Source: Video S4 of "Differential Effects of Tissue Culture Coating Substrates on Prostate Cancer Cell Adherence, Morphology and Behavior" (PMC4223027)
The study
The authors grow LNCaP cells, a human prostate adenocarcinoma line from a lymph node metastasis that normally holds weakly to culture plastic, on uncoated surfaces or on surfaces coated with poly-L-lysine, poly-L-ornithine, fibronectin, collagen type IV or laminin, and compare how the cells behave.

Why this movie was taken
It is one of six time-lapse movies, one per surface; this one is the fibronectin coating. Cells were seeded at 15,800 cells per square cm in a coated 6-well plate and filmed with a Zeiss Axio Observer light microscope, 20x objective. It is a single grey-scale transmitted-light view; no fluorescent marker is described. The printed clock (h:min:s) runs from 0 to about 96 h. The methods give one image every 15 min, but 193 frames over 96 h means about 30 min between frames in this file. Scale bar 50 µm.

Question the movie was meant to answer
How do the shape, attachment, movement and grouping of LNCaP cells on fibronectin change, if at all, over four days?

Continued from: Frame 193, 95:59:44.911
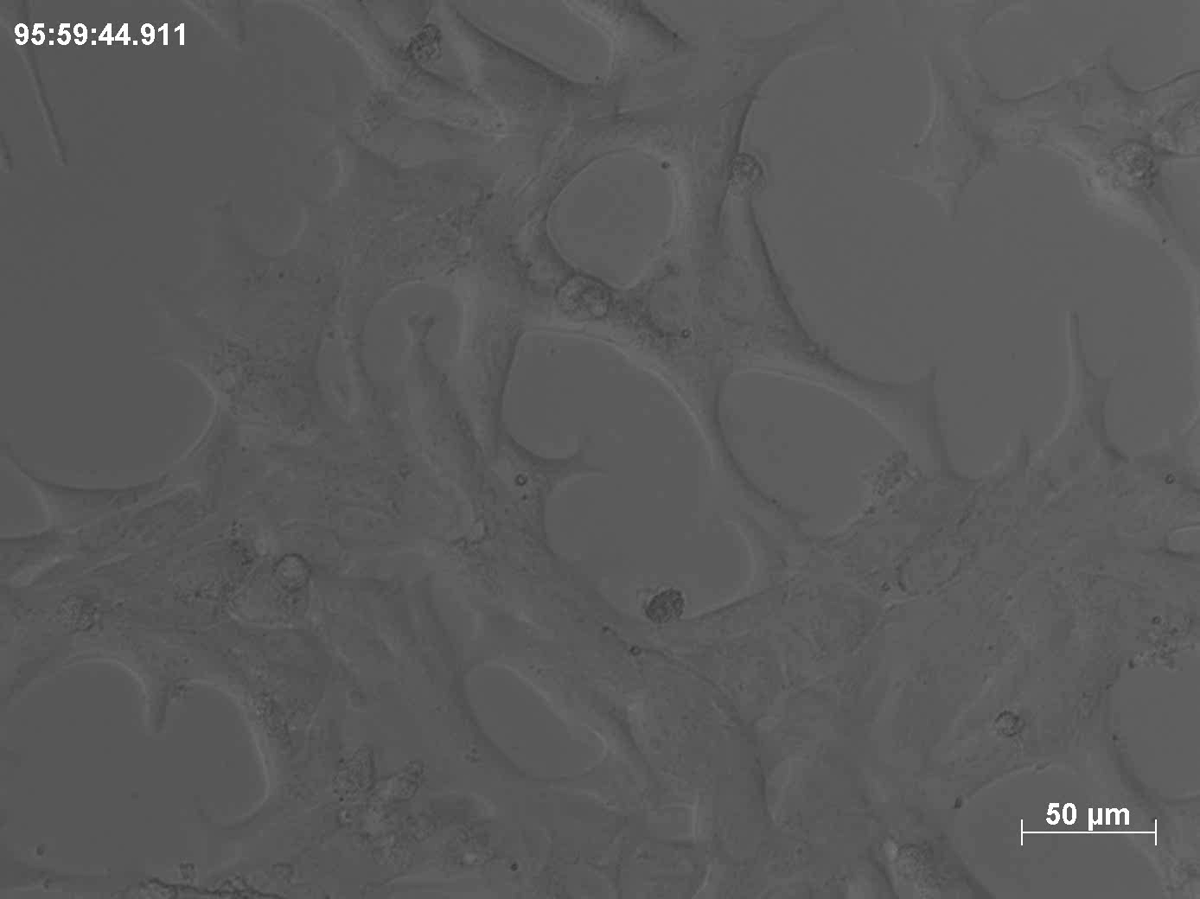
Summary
LNCaP cells on fibronectin balance matrix grip, actin-driven protrusion, myosin tension and cell contact; none of these molecules is labelled, so their roles are inferred. At 0 h nearly all cells are unspread spheres. The first flatten within an hour, many are spindles or stars by 6 h, and almost all living cells have spread by 17 h, so early differences were mainly of timing. Contacts drawn into thin bridges form an open network at 17.5 h, which is rewired as links snap, re-form or thicken into strands and hubs (19–33 h). One hub collapses at 33.5 h, then re-spreads as broad sheets grow (36–46 h). A 50 µm mound forms by 58 h and flattens by 60 h. Sheets join from about 66 h, yet windows of bare fibronectin keep opening and closing until 96 h. At least a dozen probable divisions, from 1 h to 89 h, add cells: a flat cell rounds for about an hour, splits into two spheres and both re-spread. A few cells probably die.

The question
The movie answers this partly. Shape changes clearly from spheres (0 h) to spindles and stars (17.5 h), then to mixed strands and thin sheets (70 h, 96 h). Attachment becomes nearly universal by 17 h but stays reversible, as the hub collapse between 33 and 34 h shows. Cells remain motile throughout; one freed cell crawled about 150 µm in 4.5 h (41.5–46 h). Grouping passes from pairs and chains to a network (17.5 h), strands and hubs (33 h), and finally a branched sheet with openings, not compact islands. Cell borders become hard to trace in the late, low-contrast frames, so late counts are uncertain.

In the uncoated movie LNCaP cells pass through much the same stages, with a network by 17 h and a sheet with openings at 96 h, so these are not specific to fibronectin. There, fewer cells have spread at 2 and 6 h, so the coating may mainly speed the first grip; one field per surface cannot prove it.

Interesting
1. Contacts carry load. Two rounded cells were drawn about 90 µm along their tether in an hour (13.5–14.5 h), a thread lost between 31 and 31.5 h was followed by shortening of the attached cell, and the hub's collapse dragged its neighbours. Cells may steer one another mechanically. I am fairly sure of tension, less so of steering. Test: laser-cut threads with and without blebbistatin, combined with traction force microscopy and E-cadherin blocking.

2. Windows persist despite crowding, and division can enlarge them. Smooth, concave edges at 70–96 h suggest contractile cables spanning adhesive anchors, with tension opposing closure. At 87.5–89 h a cell between two openings let go, rounded and probably divided, and the openings merged. Moderately sure of both. Poor local coating is not needed, since uncoated cells also leave windows. Test: image myosin, F-actin and chromosomes live, and inhibit ROCK or block mitotic entry.

3. A flat cell rounded into a 28 µm sphere that stayed smooth from 67.5 to 75 h, then broke into blebs within 30 min. Dividing cells here were round for about an hour. This could be mitotic arrest ending in death, or swelling of a cell that was already dying. Sure of probable death, unsure of arrest; it is a single cell. Test: film H2B-GFP with a caspase reporter and count such events on each surface.

